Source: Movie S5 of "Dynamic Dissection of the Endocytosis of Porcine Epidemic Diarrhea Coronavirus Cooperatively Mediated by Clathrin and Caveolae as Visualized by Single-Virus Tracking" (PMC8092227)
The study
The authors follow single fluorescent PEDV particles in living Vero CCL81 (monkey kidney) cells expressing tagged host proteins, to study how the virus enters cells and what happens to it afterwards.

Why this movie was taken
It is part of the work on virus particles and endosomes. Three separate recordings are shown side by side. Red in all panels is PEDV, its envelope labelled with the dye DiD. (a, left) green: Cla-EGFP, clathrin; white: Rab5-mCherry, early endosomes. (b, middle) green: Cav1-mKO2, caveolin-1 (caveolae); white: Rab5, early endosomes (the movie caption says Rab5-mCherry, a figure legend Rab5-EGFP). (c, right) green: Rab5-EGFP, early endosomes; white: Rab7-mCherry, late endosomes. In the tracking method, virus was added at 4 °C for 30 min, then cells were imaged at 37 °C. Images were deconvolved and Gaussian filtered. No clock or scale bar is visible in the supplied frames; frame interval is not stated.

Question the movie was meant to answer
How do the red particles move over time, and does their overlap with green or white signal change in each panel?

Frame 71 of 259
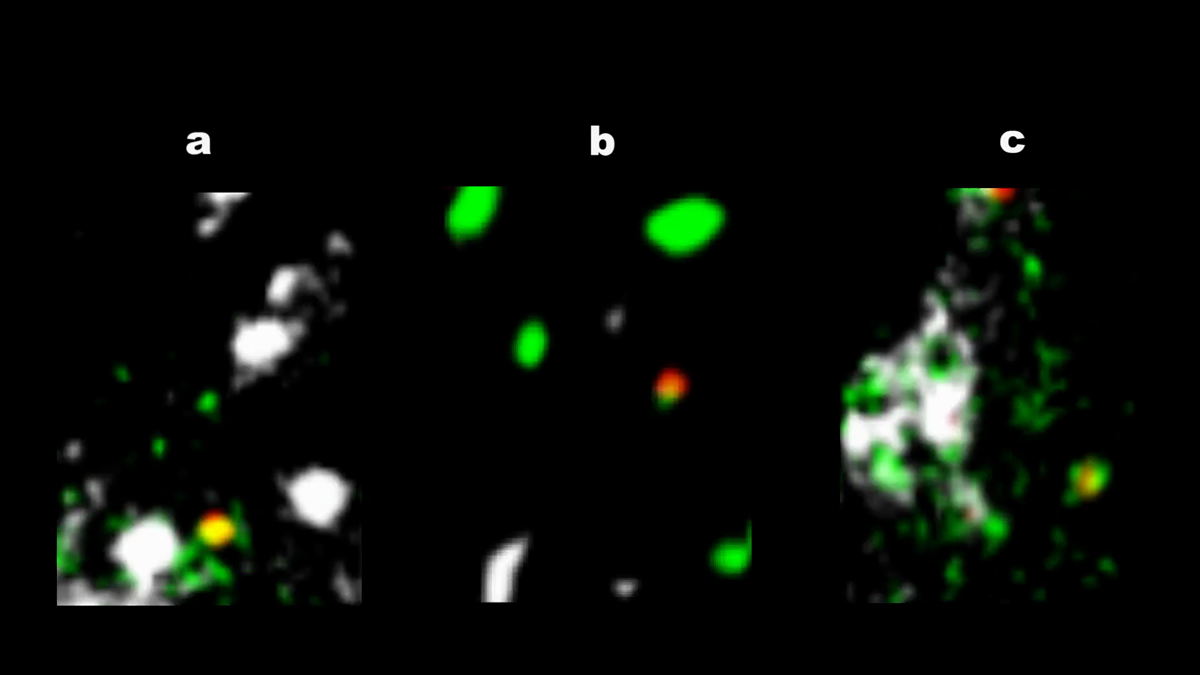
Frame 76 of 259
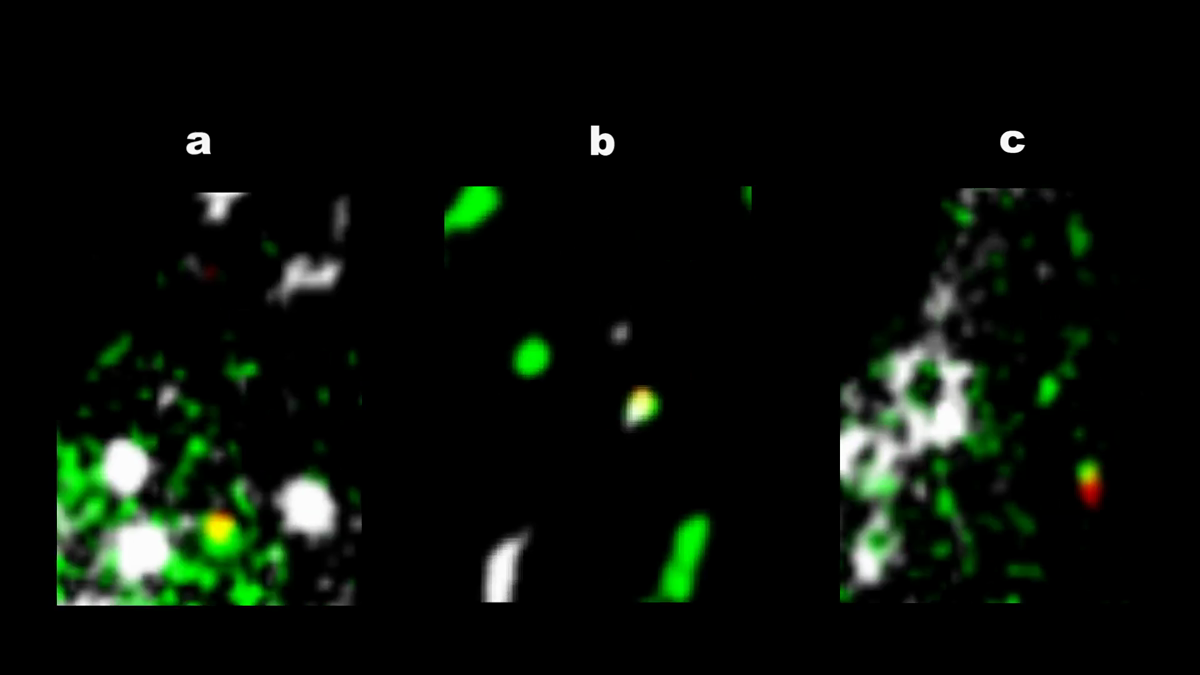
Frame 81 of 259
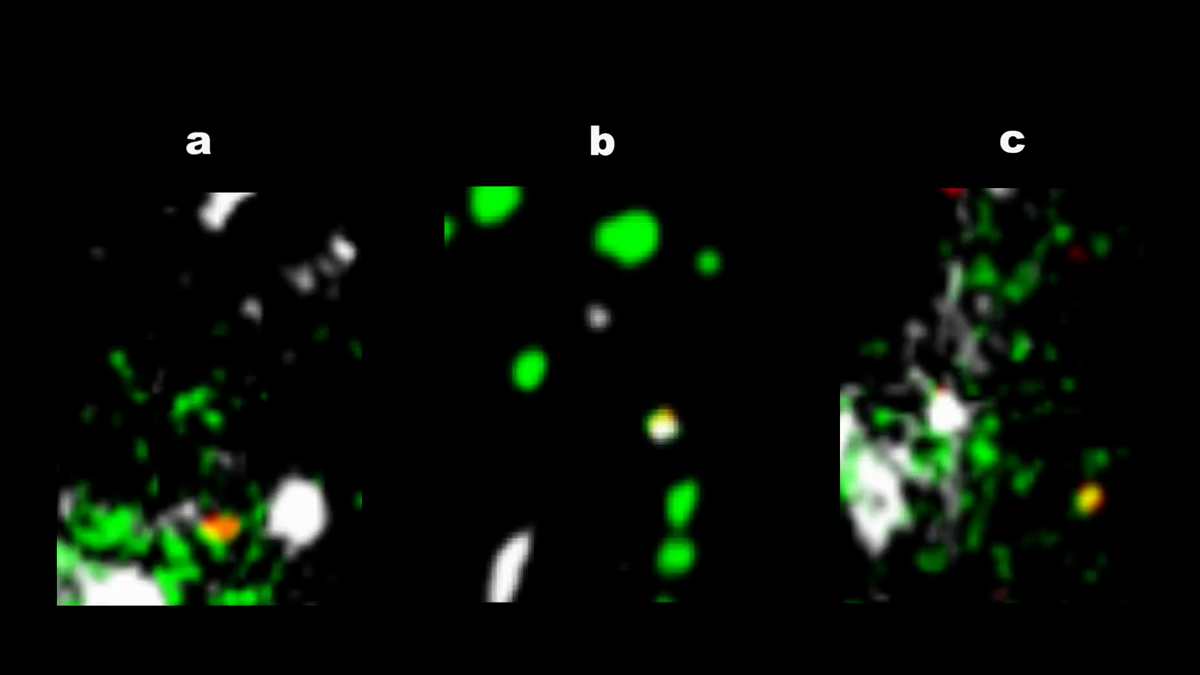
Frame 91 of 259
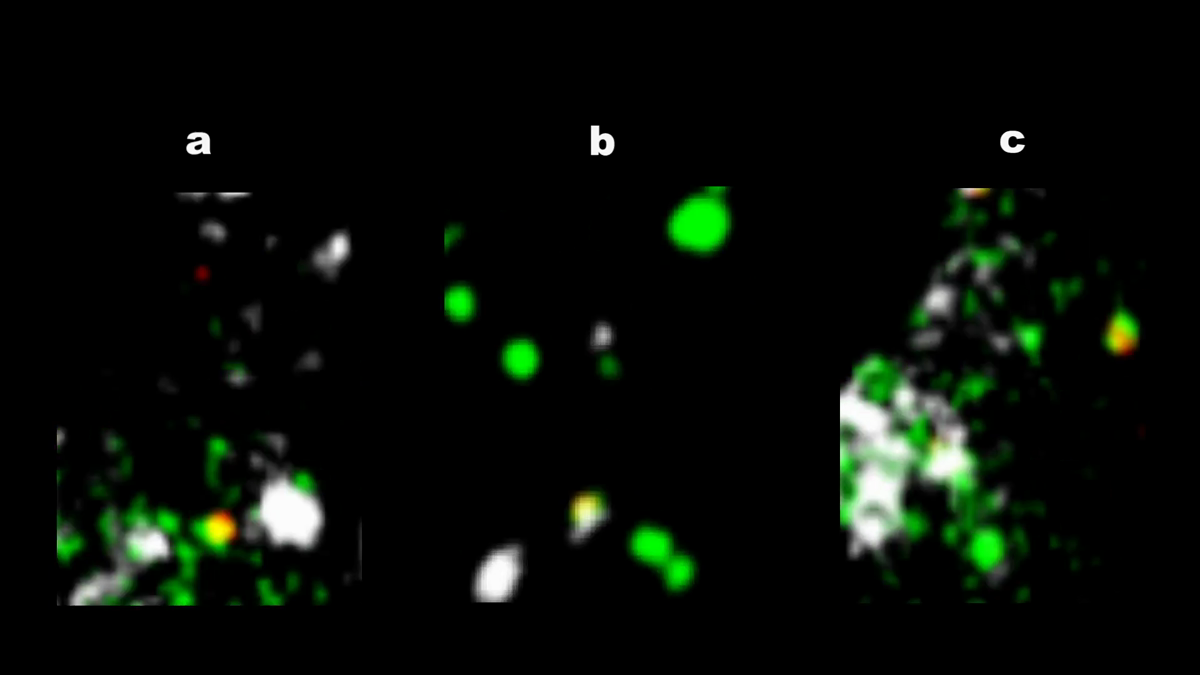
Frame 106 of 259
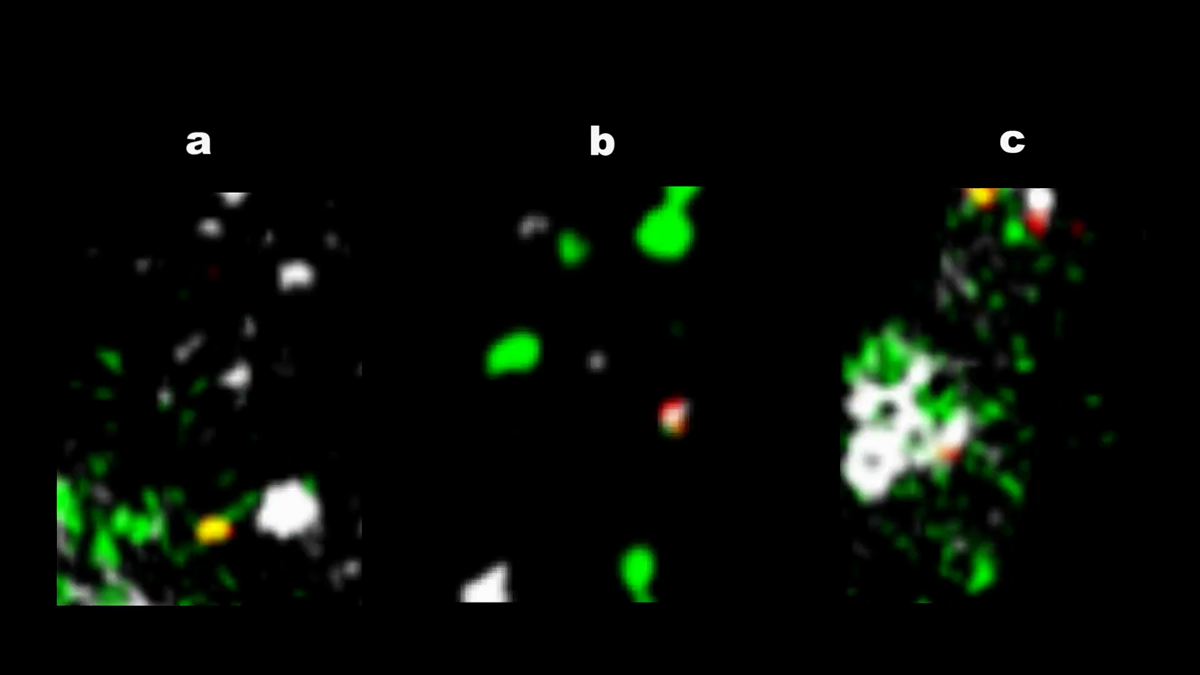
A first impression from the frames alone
The caveolin-1-bearing virus gains Rab5 after it starts moving, with no visible donor endosome, and the Rab5 then builds up. Seen: caveolin-1 covers the still virus at 61. The virus moves at 66-71 without Rab5 and carries partial Rab5 by 76. The nearby small Rab5 body stays separate before and after, and the large Rab5 body at the field edge never reaches the virus. Rab5 then fluctuates (a side patch at 81-106, about a third at 117) before covering nearly all of the particle at 121-161, when the carrier is much brighter in Rab5 than the small endosome it passed. Known: Rab5 recruits its own activators and can amplify on a membrane. Inference: the caveolin-1 carrier may acquire early-endosome identity by local Rab5 recruitment after departure, rather than by fusing with an existing Rab5 endosome. A donor arriving from above or below focus is the main alternative.

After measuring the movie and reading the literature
Virus carrier turns Rab5-positive; how is unresolved
One virus particle carrying caveolin-1 gains the early-endosome marker Rab5 around the time it speeds off, as the authors already plotted, but display threshold and a 5.7-second sampling gap mean this movie cannot say whether Rab5 was recruited locally or came by joining another endosome.

The mechanism cannot be tested here: there is one particle (1 of 1), no visible z information, and no raw channels. What can be checked is the sequence.

A coronavirus particle in panel b rests, gathers caveolin-1, dashes off and becomes Rab5-positive. The first reader proposed that it makes its own early-endosome coat after leaving, rather than merging with an endosome.

The core event is real. Each image is repeated five times, leaving 49 images, about 5.65 s apart when matched to Fig 9. Displayed Rab5 on the virus is 5 thousand units at f71, after an 87-pixel dash, and 92 thousand at f76. The small Rab5 body nearby stays 75-86 pixels away.

Three parts weaken. First, "without Rab5" depends partly on the black level. A Rab5 spot appears at f61 while the virus is still, though in one image and without a compression control. The authors' plot for this particle rises from 0.18 at 62 s to 0.45 at 73 s and 0.70 at 96 s; the movie follows it (rho 0.94). Against this, resting values had already reached 0.40, so the timing is "around", not clearly before, departure. Second, Rab5 does not build steadily: it falls fourfold by f116, rebounds in one image and falls again later. Third, unseen donors are realistic. Another Rab5 body is at the lower edge at f71 and gone at f76, and the small body is undetectable in 5 of 24 images. No contact is seen at onset, however.

Plotted caveolin-1 jumps from 0.45 to 0.84 as Rab5 appears. Joining another body or changing focus predicts that; local recruitment alone does not. But caveolin-1 was already fairly high at f61, and the plotted Rab5 rise spans several images, which favours recruitment. I put unseen merger at about 45%, local recruitment 30%, focus 20%; all are inference.

Elsewhere, 1 of 2 scored particles gains Rab5 with no visible donor (S6a, nearest Rab5 edge 71 pixels); the other docks on visible Rab5 membrane (S6c). Neither carries caveolin-1.

The paper already reports and plots the gain, without discussing recruitment versus merging in the passages read. The nearest paper opened states that retrovirus carriers either merge with Rab5 endosomes or slowly accumulate Rab5; dengue tracking makes the same distinction for Rab7. What is left as new is only a caveolin-1 carrier, in one thresholded track. Low interest; the useful caution is to read Fig 9D beside the overlay, where caveolin-1 is not "nearly stable".

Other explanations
1. Local Rab5 recruitment on the carrier (about 30%). For: plotted rise spread over about six images; nearby body unmerged; Rab5 feedback is known; S6a and the slow rise in Fig 11B. Against: simultaneous Cav1 jump, fourfold losses and rebounds.
2. Focus or height change (about 20% as main cause; likely adds to fluctuations). For: Cav1 and Rab5 dip and rebound together (f106-121). Against: summed red is similar at f71 and f76 (144, 152k) while displayed Rab5 differs 18-fold; but post-onset red includes white, so this control is imperfect.
3. Chance overlap with a separate Rab5 body (under 5%). Against: Rab5 is on the virus in all 34 later images over long paths.
4. Bleed-through (under 5%). Against: the small Rab5 body is pure white with no added green, and other Cav1 bodies show no Rab5 beyond compression rings. Which tag Rab5 carried is inconsistent in the paper.
5. Channel lag as cause of the side patch: not supported (projection on motion -0.18 px against shuffled -0.10 +/- 0.44; next step 0.05 against -0.08 +/- 0.41), a weak test with 34 points.

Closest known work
Nearest: PMC4065388 (opened at its abstract): single avian retroviruses; "virus-carrying vesicles either merged with the existing Rab5-positive early endosomes or slowly accumulated Rab5". Same two alternatives; differs in virus and, in the passages read, no Cav1 label. Left as new: only that the carrier is Cav1-positive and the virus PEDV, in one particle.
PMC2592694 (opened): dengue tracking; 86% of 51 first enter Rab5 endosomes; Rab7 gained gradually (55%) or by merging (45%); clathrin route.
PMC8654373 (opened): Rab5 effectors recruited to early endosomes in a positive feedback loop; no virus-on-Cav1 carrier in the passages read.
PMC2821916 (opened): Rab5 feedback has a threshold and delayed onset; modelling and cell assays.
PMC8106955 (opened): new Rab5 endosomes bud from maturing ones; different mechanism.
PMC9986827 (opened): in neurons Rab5 and Rab21 preferentially serve clathrin and caveolin routes; no virus.
The 7 searches run found none showing Rab5 arriving on a live Cav1-positive virus carrier with recruitment separated from merging; the search covers titles and abstracts of open papers only.

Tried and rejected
Treating frames as independent: each image is repeated 5 times. Channel lag for the side patch: no alignment with motion. Bleed-through: not seen at display level. Red brightness after onset as a focus control: white adds to red (blue-red rho 0.85 is built in). Screen-blend decoding: depends on an assumed blend, not relied on. Panel a as a repeat: Rab5 too crowded to score. Early S6a tracking near the masked top edge is unreliable; f91-f96 checked in the montage. Not run: compression null for the f61 spot; permutation test of Cav1-Rab5 co-variation.

